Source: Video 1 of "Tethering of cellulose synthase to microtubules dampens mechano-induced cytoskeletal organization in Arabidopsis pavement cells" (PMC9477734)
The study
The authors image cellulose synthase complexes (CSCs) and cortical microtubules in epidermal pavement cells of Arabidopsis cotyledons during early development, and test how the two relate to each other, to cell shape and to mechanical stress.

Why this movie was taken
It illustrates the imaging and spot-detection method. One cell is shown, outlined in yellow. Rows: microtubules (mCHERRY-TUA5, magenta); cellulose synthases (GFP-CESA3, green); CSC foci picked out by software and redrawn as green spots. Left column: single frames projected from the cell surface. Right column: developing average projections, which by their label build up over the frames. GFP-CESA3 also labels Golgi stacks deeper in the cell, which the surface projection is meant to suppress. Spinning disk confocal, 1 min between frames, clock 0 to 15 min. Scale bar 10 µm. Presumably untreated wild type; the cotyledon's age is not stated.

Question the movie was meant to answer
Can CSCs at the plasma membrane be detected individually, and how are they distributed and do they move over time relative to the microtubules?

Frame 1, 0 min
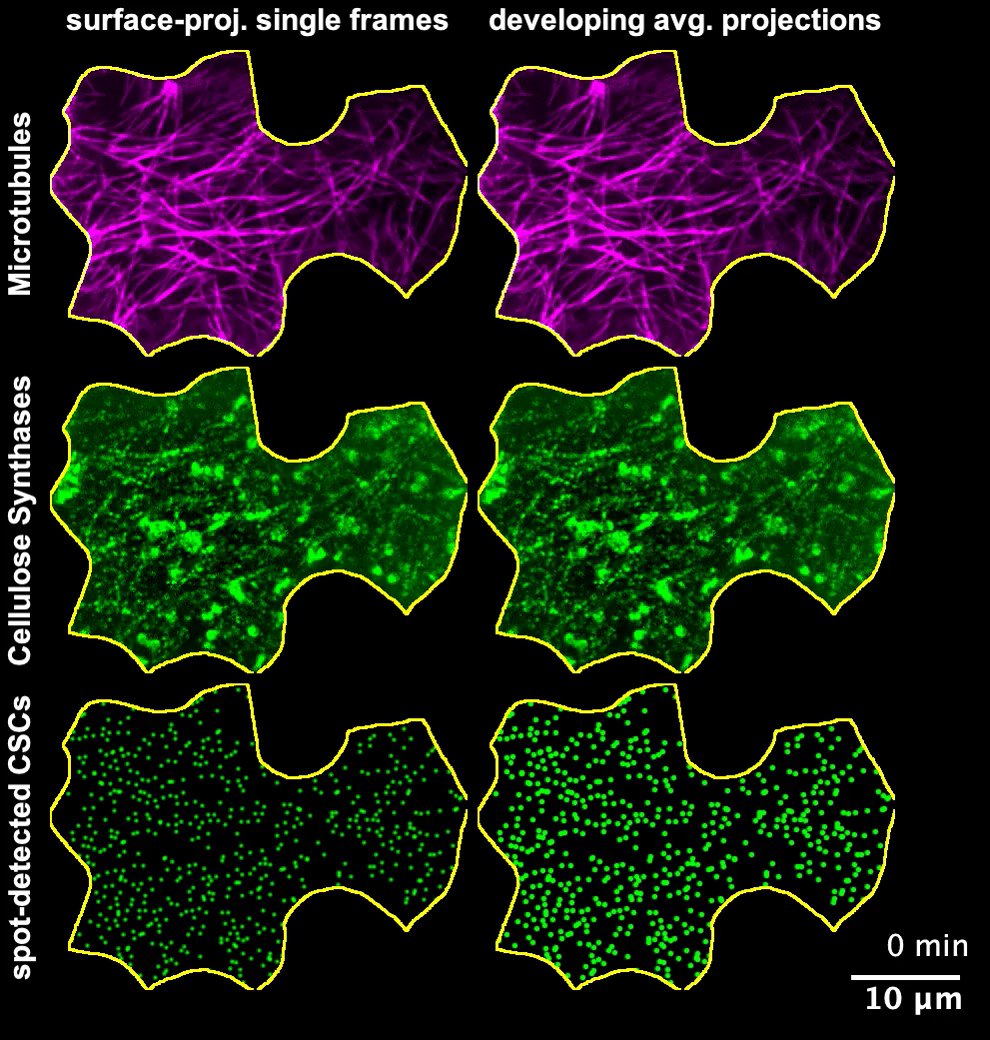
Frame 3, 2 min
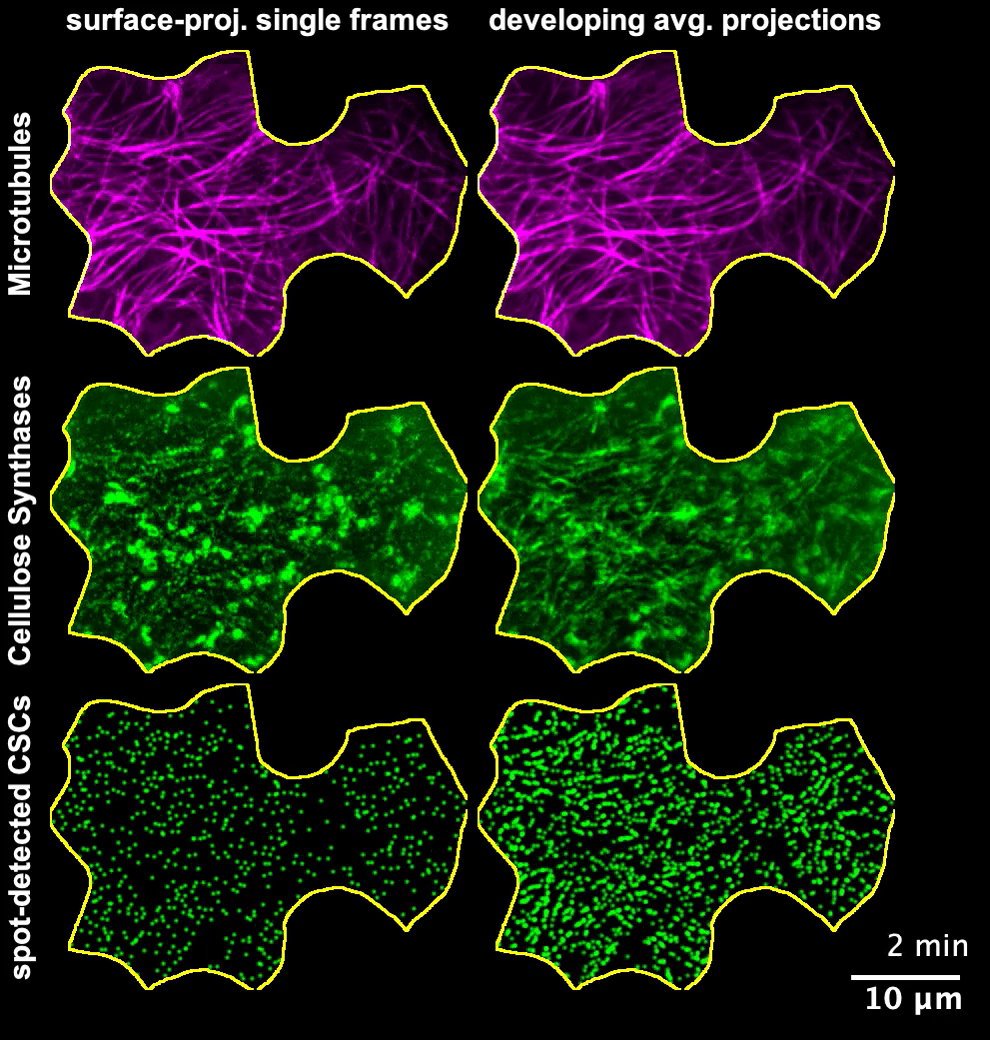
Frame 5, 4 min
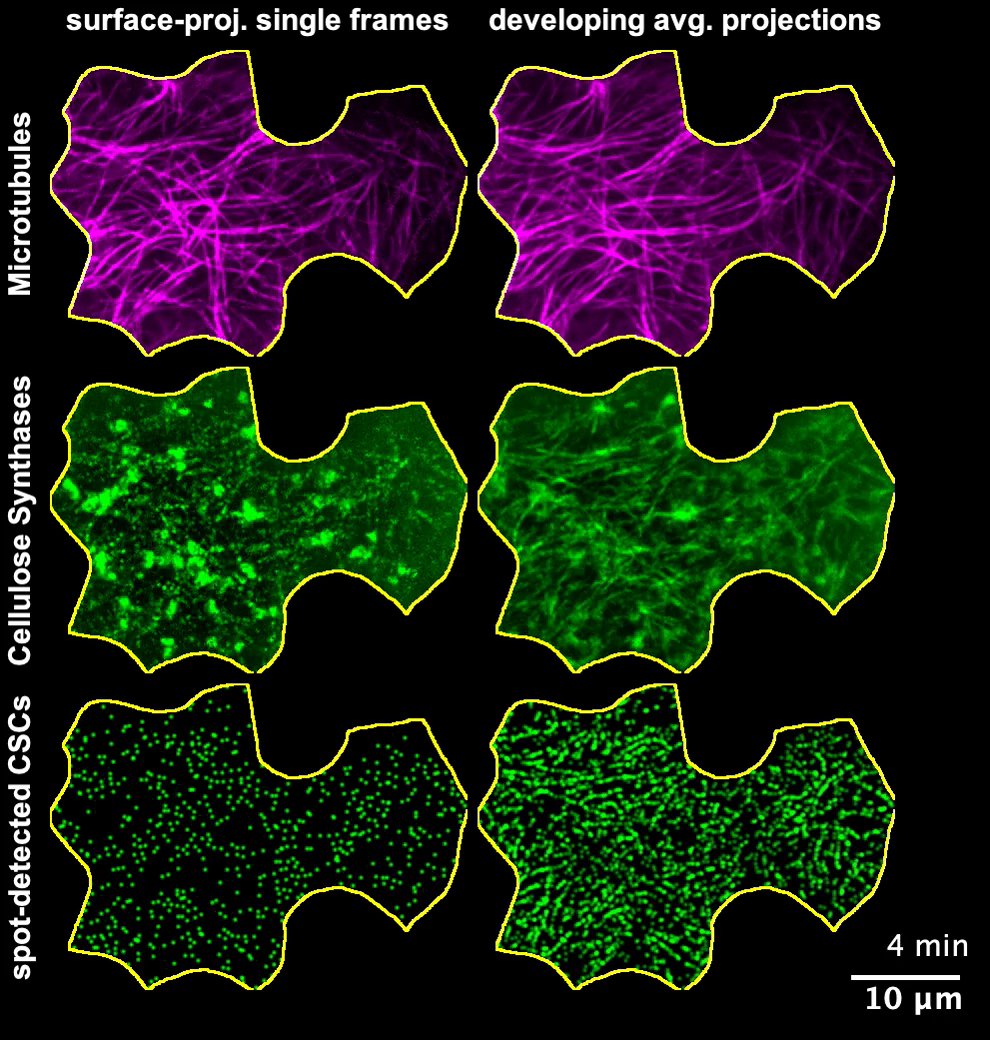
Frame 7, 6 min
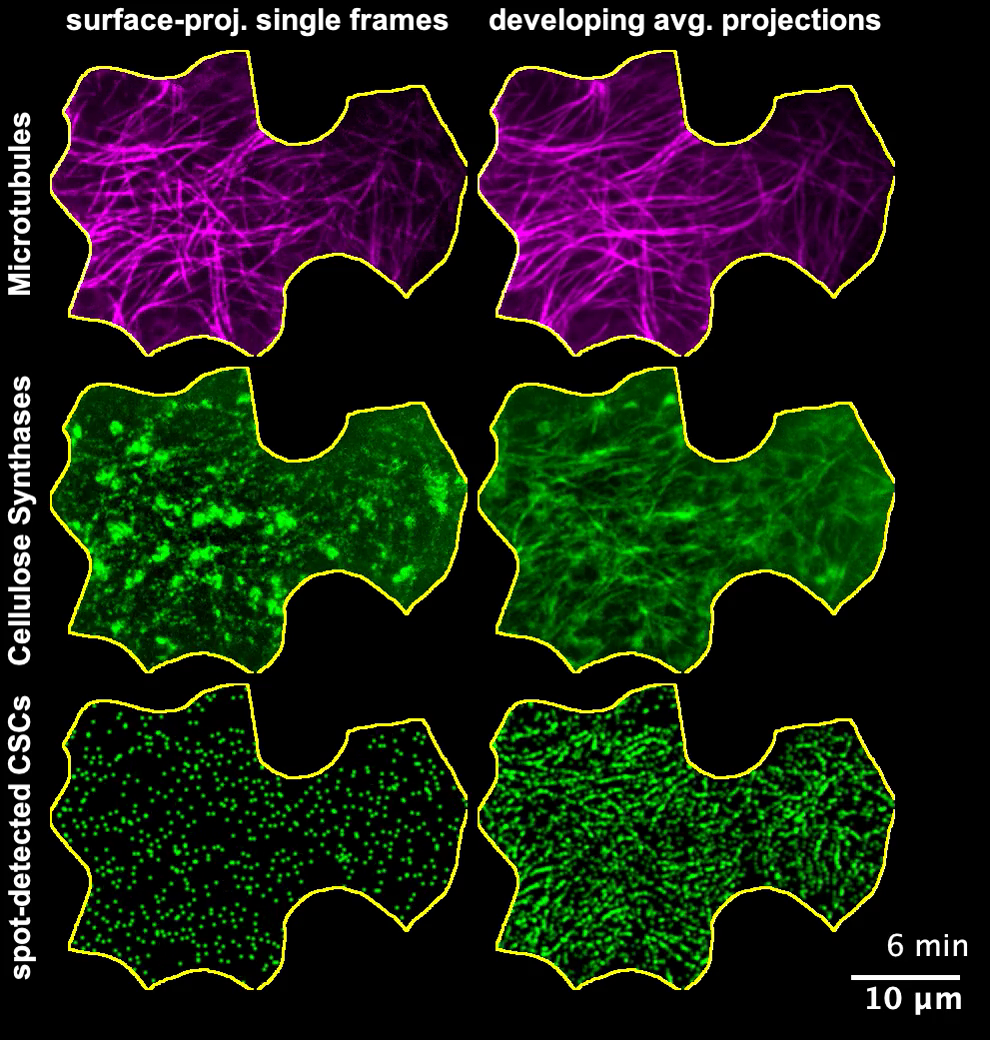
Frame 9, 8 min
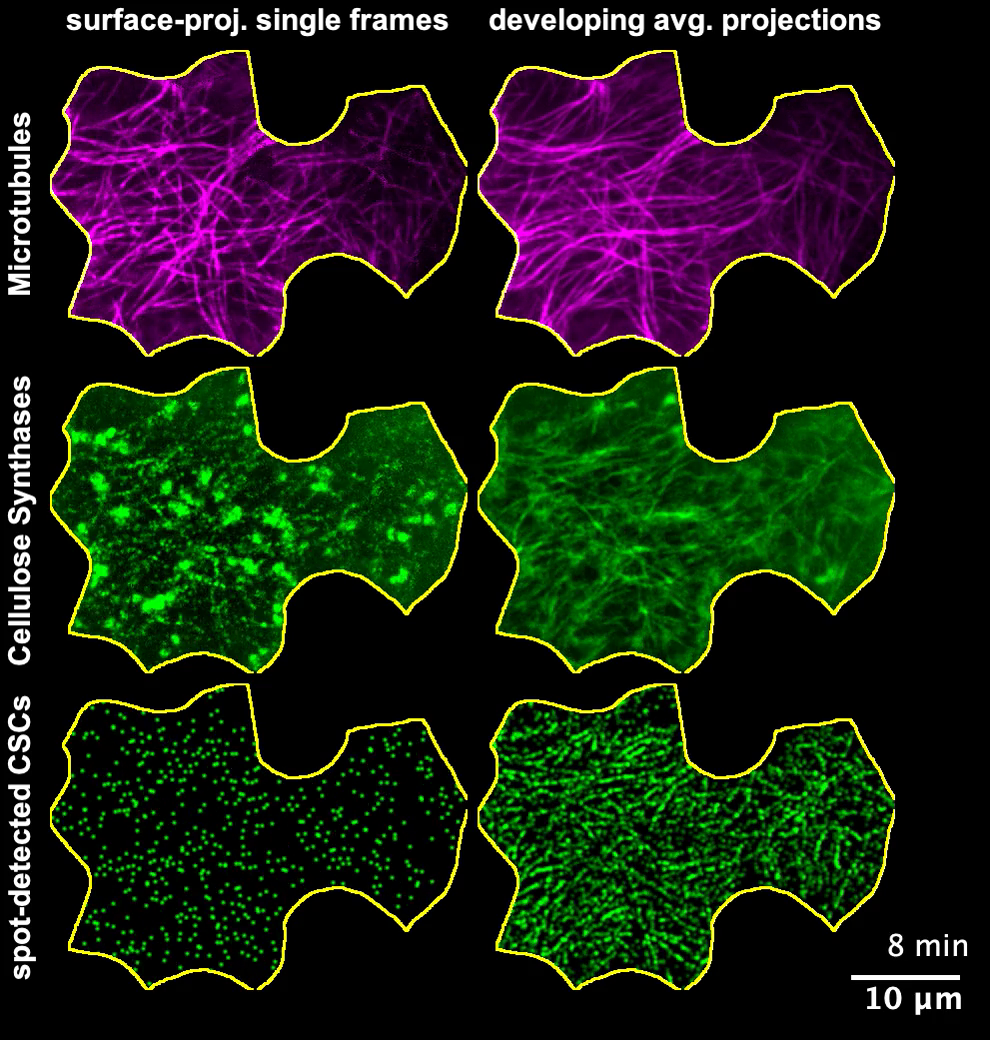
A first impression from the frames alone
CSC foci match where microtubules were 2-3 min earlier better than where they are now. Frames, from the notes' whole-movie comparison: foci overlap best with microtubules from 2-3 min before, less with simultaneous ones, and least with later ones. This differs from the turning event because it concerns position across the whole body. Inference: the wall-making machinery keeps a short memory of recent tracks, so cellulose follows a time-smoothed array and ignores brief rearrangements such as the 4 min tangle. The overlap is modest, and the mid-body turn may supply much of the asymmetry.

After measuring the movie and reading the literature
Cellulose synthases mark where microtubules were minutes ago
In the few leaf-surface cells measured, the enzymes that spin cellulose match the guiding microtubules of one to three minutes earlier better than the present ones, because they are slow to gather on new microtubules and linger briefly where old ones vanished.

Tests that failed or could not be run come first. Following single CSCs across loss of their microtubule was not done; one-minute frames make it hard. The reader's idea that the 4 min tangle is ignored came out against: its transient part appears weakly in the foci one to two minutes later. Enrichment of vacated sites at 2 min holds in one of three cells. The simulation that fits best keeps foci still; moving versions give too little asymmetry.

The observation holds. In movie 1, CSC foci match the microtubules of two minutes earlier best (.464), the present ones slightly less (.429), and those two minutes later far less (.271). Past exceeds future in 14 of 14 frame pairs at 2 min and in 25 of 25 spatial blocks. Shifted foci give zero, and the spot row matches the raw CESA3 panel at lag zero. The exact peak, -1 to -3 min, is poorly resolved; the asymmetry is the robust part.

It repeats in three of three other usable movies with tethered CSCs: a Video 4 wild-type cell, a Video 3 DMSO cell, and one ablation field at three times, where arrays are slower and the peak broad. It is absent in one oryzalin cell and small in one pom2-8 cell, below what detection noise alone would leave.

Site histories show two contributions. In three of three wild-type or mock cells, sites with a one- or two-minute-old microtubule hold only the cell-average CSC density; pooled density rises to 1.57 at four to five minutes, against 1.78 on standing microtubules and .65 where there are none. In three of three cells, sites that lost a microtubule one minute ago remain enriched (1.39 pooled). Sites occupied for one frame leave no enrichment (.83); sites held four frames or more do (1.53). Some one-frame sites may be noise.

The simplest cause is turnover: CSCs arrive on microtubules over minutes and briefly outlast them. A five-minute replacement model on the real microtubules gives nearly the observed curve; instant followers do not. That cause is inferred. Later CSCs following old cellulose tracks may add to it. No dedicated memory is needed, and cellulose itself was not imaged, so the interpretation is partly supported.

The source paper shows this cell at 48 h in Supplementary Figs 1 and 2, as snapshots and projections, and reports one co-localization value per cell. No lag was found. The nearest opened work describes simultaneous rotation of CSC tracks and microtubules, delivery to microtubules and movement without them. What remains new is the minute-scale delay and its slow-filling side, in few cells.

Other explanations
1. Bleaching, focus or display trend, about 2%. It would grow with lag; the asymmetry levels off and is absent with oryzalin.
2. Frame offset between panels or channels, about 2%. Spots match CESA3 at lag 0; Golgi-scale CESA3 vs MT correlation also has its maximum at lag 0.
3. Mid-body turn alone, under 2%: 25/25 blocks.
4. Golgi contamination, about 2%: bright objects are rejected by the authors (Supplementary Fig. 1) and by my detector.
5. Later CSCs following old cellulose tracks, about 35% as an added contribution. For: moving models fall short and long past lags stay high (-9 .253 vs +9 .057). Against: lost sites return to the cell mean by about 3 min (1.09, then 1.04).
6. Thresholding or image noise making 'new' and 'one-frame' sites partly false, about 15% for the gain/loss numbers; it cannot create a past/future difference, since MT-MT correlation is symmetric.
7. Microtubules growing away from CSC-rich tracks, about 5%: sites about to gain hold .91 to .56 of mean, near any MT-free site.

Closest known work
Nearest opened: PMC3952479 (review, passages): CSC trajectories rotate simultaneously with MT arrays in hypocotyls. Same coupling; no minute-scale delay in the passages.
- PMC7260726 (passages): concurrent rotation, uncoupled in csi1. Same dependence on CSI1; no lag seen.
- PMC10656550 (passages): delivery of CSCs from Golgi to cortical MTs; cites Gutierrez 2009 and Sampathkumar 2013 (lifetime). Supplies the placement step.
- PMC6161165 (passages): CSCs keep moving off MTs and after oryzalin. Supplies persistence.
- PMC9477734 (source, opened): same data, static overlap only.
From memory, not opened: Paredez 2006; Gutierrez 2009; Chan and Coen 2020 (CSCs following earlier trails without MTs).
Left as new, within the openly licensed papers searched: a measured lag of 1-3 min in undisturbed cells, and the gain-side delay of about 3 min. The unopened papers may hold part of it.

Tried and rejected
Tested and not the cause: bleaching/focus trend, panel offset, local turn, filter scale, registration, detector bias, shifted-foci chance overlap; denoising by averaging (future averaging lowers the score).
pom2-8 detection noise: my spots agree with the authors' frame 1 spots at 46% (68% in Video 4 wild type). Replacing 33%, 50% and 67% of wild-type foci by random points leaves .088, .064 and .042, still above the .023 in pom2-8, so noise alone is not enough, with one mutant cell.
Claim that the 4 min tangle is ignored: came out against. The part of the 4 min MT frame absent 2 min before and after scores .04 with foci of that minute, .09 and .13 one and two minutes later, then .06 (no shifted control). Weak and late, like other frames, but not ignored.
Dropped on rechecking: vacated sites enriched for 2 min as a general claim (1/3 cells), and new microtubules being nearly empty.
Own detector matches the authors' foci at 77% in movie 1, 68-75% in wild type, DMSO and oryzalin, 37-48% in the ablation fields.

